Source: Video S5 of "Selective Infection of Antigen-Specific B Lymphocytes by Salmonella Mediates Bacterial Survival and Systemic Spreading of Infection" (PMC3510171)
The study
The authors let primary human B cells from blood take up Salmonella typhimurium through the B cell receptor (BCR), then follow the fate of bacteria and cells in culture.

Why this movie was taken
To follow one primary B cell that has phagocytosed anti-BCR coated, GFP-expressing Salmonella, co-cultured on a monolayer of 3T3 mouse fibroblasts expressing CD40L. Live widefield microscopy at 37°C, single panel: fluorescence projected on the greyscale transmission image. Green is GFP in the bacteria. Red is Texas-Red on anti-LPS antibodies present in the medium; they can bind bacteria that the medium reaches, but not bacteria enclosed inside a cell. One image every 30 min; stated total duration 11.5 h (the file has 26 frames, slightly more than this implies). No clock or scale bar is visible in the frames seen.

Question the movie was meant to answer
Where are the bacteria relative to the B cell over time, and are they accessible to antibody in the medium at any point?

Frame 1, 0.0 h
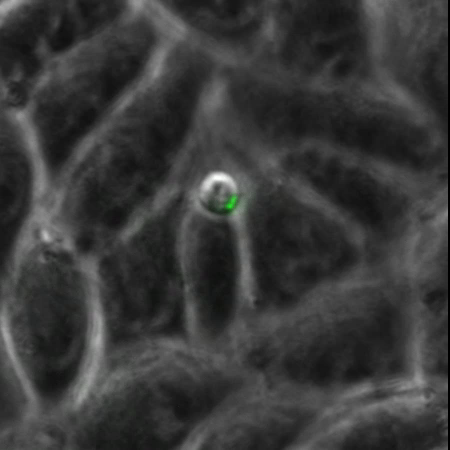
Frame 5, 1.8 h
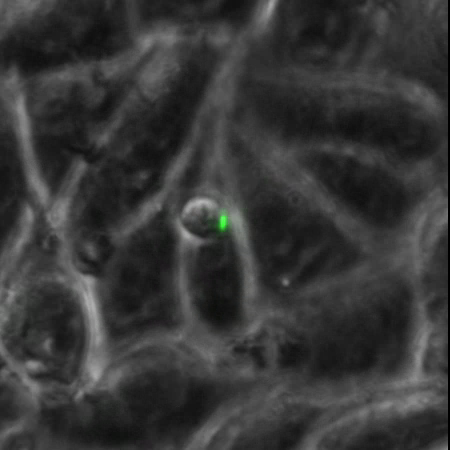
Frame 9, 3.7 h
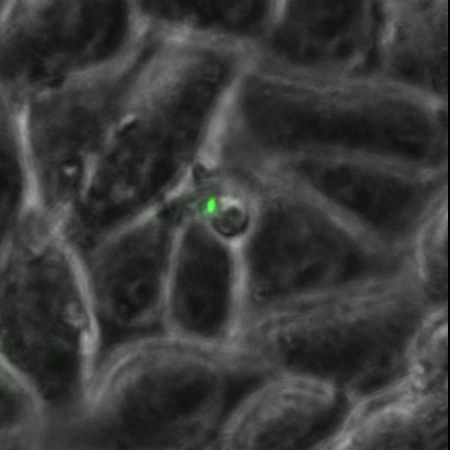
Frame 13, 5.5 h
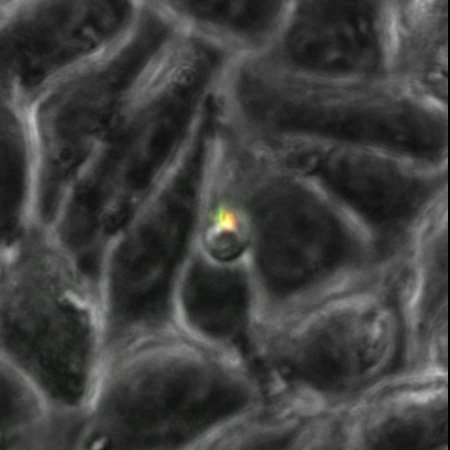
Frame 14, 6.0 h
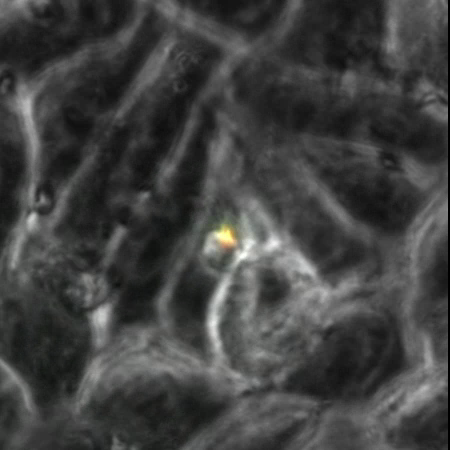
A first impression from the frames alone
A rod lying at or beyond the B cell's visible edge stays unlabelled for hours, then becomes antibody-accessible within one frame interval. Seen: the GFP rod sits at or just outside the B cell outline at 1.8, 2.3, 3.2 and 3.7 h, often with its long axis along the cell edge, and shows no overlapping Texas-Red. At 4.6 h it has a similar position and orientation but carries Texas-Red, which then rises over about an hour. Apparent position therefore does not predict accessibility. Inference: a thin membrane-covered pocket at the periphery opens or fuses with the plasma membrane while the host outline stays intact, so the last step is uncovering rather than transport. A leaky plasma membrane is a weaker alternative.

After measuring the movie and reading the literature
Bacterium near cell edge, hidden from antibody
In one filmed B cell, a bacterium lay at or past the visible cell edge in several frames without picking up antibody from the medium, moved back over the cell, and was labelled 30 minutes later, so a flat picture did not clearly show when it had been released.

Limits first. This is one rod in one B cell and one labelling event. No membrane, vacuole or viability marker, depth information or early labelled free bacterium is available, so the mechanism is untested. No other movie can repeat the antibody test: S4 has no antibody channel, and S6 holds no red signal despite its legend.

What is seen. Red anti-LPS under the rod is indistinguishable from background in all seven frames 4-10, then jumps to 48 grey levels in frame 11 and doubles and triples in the next two. GFP was bright, even clipped, without red beforehand, so this is not bleed-through. The switch is firm, and is the paper's own result.

Position is less firm. One edge fit puts the rod outside the outline in five of seven unlabelled frames. Repeating it with eight edge definitions, at least six agree in those five frames, but all eight agree only in frame 6; the innermost edge puts the rod mostly inside in five of seven. The first labelled frame is outside under all eight. Unlabelled rods therefore lay at or beyond the visible edge, but 'beyond' is secure in one frame.

The first reader also left out frame 10. Immediately before labelling the rod projects inside the outline under every definition and is defocused. It then moved outward in the same interval in which label appeared. 'Uncovering rather than transport' is contradicted in this event, at this frame rate.

Best explanation: a rod enclosed near the cell edge, whose compartment opened between frames 10 and 11 without lysis. The sharp onset and the cell remaining rounded and mobile for about 7 h support this; the membrane is inferred. The main rivals are an ordinary peripheral rod made to look protruding by the phase halo, and an external rod shielded beneath cells. Fig 1A shows bacteria in CD63-lined phagosomes within the cell, not in protruding pockets, and Fig 2A rods lie within the outline.

Source paper. Fig 3B prints the green 3.5 h frame and the yellow 5 h frame without remark; the S5 legend's 6.5 h is later than the figure. Figs 3A and 5C mark release by position, and Fig 4 by centroid distance. This movie is a caution for that practice, not evidence that those counts are wrong; the FACS data do not depend on position.

Membrane-bound bacteria beyond a cell body, and exit with the host intact, are known. What remains new is a single-cell remark. Confocal imaging with a membrane dye at 1 min would decide it.

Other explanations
1) Ordinary peripheral intracellular rod, its apparent protrusion made by the phase halo, defocus or a thin cell extension, then released as the paper says: about 0.3, overlapping the best explanation. For: innermost-edge fits put the rod mostly inside in 5 of 7 unlabelled frames. Against: frame 6 is outside in 8 of 8 fits.
2) Rod already extracellular but shielded between B cell and fibroblasts: about 0.15. For: frame 10 defocus; the paper says B cells move under and over the monolayer. Against: bright rounded cell in frames 1-10, the paper's appearance for cells on top; antibody should diffuse in within minutes (established knowledge).
3) Antibody absent, too dilute or masked early (the coat contains anti-LPS mAb 1E6): about 0.1. For: no other labelled bacterium before frame 20. Against: expected to give a ramp, not ten near-zero frames and a jump; Methods put it in the medium.
4) B cell leak or death: about 0.05. Against: rounded and mobile to frame 25, no red filling the cell. No dye.
5) Channel misregistration: under 0.05 for the red onset. Exposures look sequential (red and green about 20 px apart for a free object in frame 26), but frame 11 agrees within 2 px, and the rod lies right, top and left of the cell in different frames.

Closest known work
Nearest: PMC3510171 (source, opened): same movie and same switch. Left as new: only the remark that the rod was at or beyond the outline while unlabelled and went back inside before labelling, in one cell.
PMC2920849 (opened, passages): Cryptococcus leaves macrophages by phagosome-plasma membrane fusion with the host intact, shown by loss of phagosomal dextran. Same kind of exit; differs in organism, host, speed and probe.
PMC11323529 (opened, passages): Chlamydia spheres and extrusions, bacteria beyond the cell body but still membrane-bound. Same principle; differs in size and host.
PMC9973279 (opened, passages): live Brucella egress in vacuoles; HeLa cells; no external antibody in the live imaging in the passages read.
PMC12421892 (title and abstract only): Listeria protrusions.
No paper found on live antibody access versus projected position of a rod in B cells; searches not exhaustive.

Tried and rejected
Median-edge radius: rejected, the phase halo gives two radii. Single-edge circle fit: kept, but shown by a check to be one choice of several. Gradual label before onset: rejected, within noise while the same measure finds frame 11. Bleed-through: rejected. S6 as a second antibody test: no red in the file. Went against my first reading: edge-definition dependence, frame 10 inside, frame 7 ambiguous, no protruding phagosome in Fig 1A, rods within the outline in Fig 2A, no early labelled free bacterium. Position of the rod after labelling (frames 12-25) was viewed, not measured; in frame 18 the labelled rod overlaps the outline by eye. S1 and S3 were not opened.

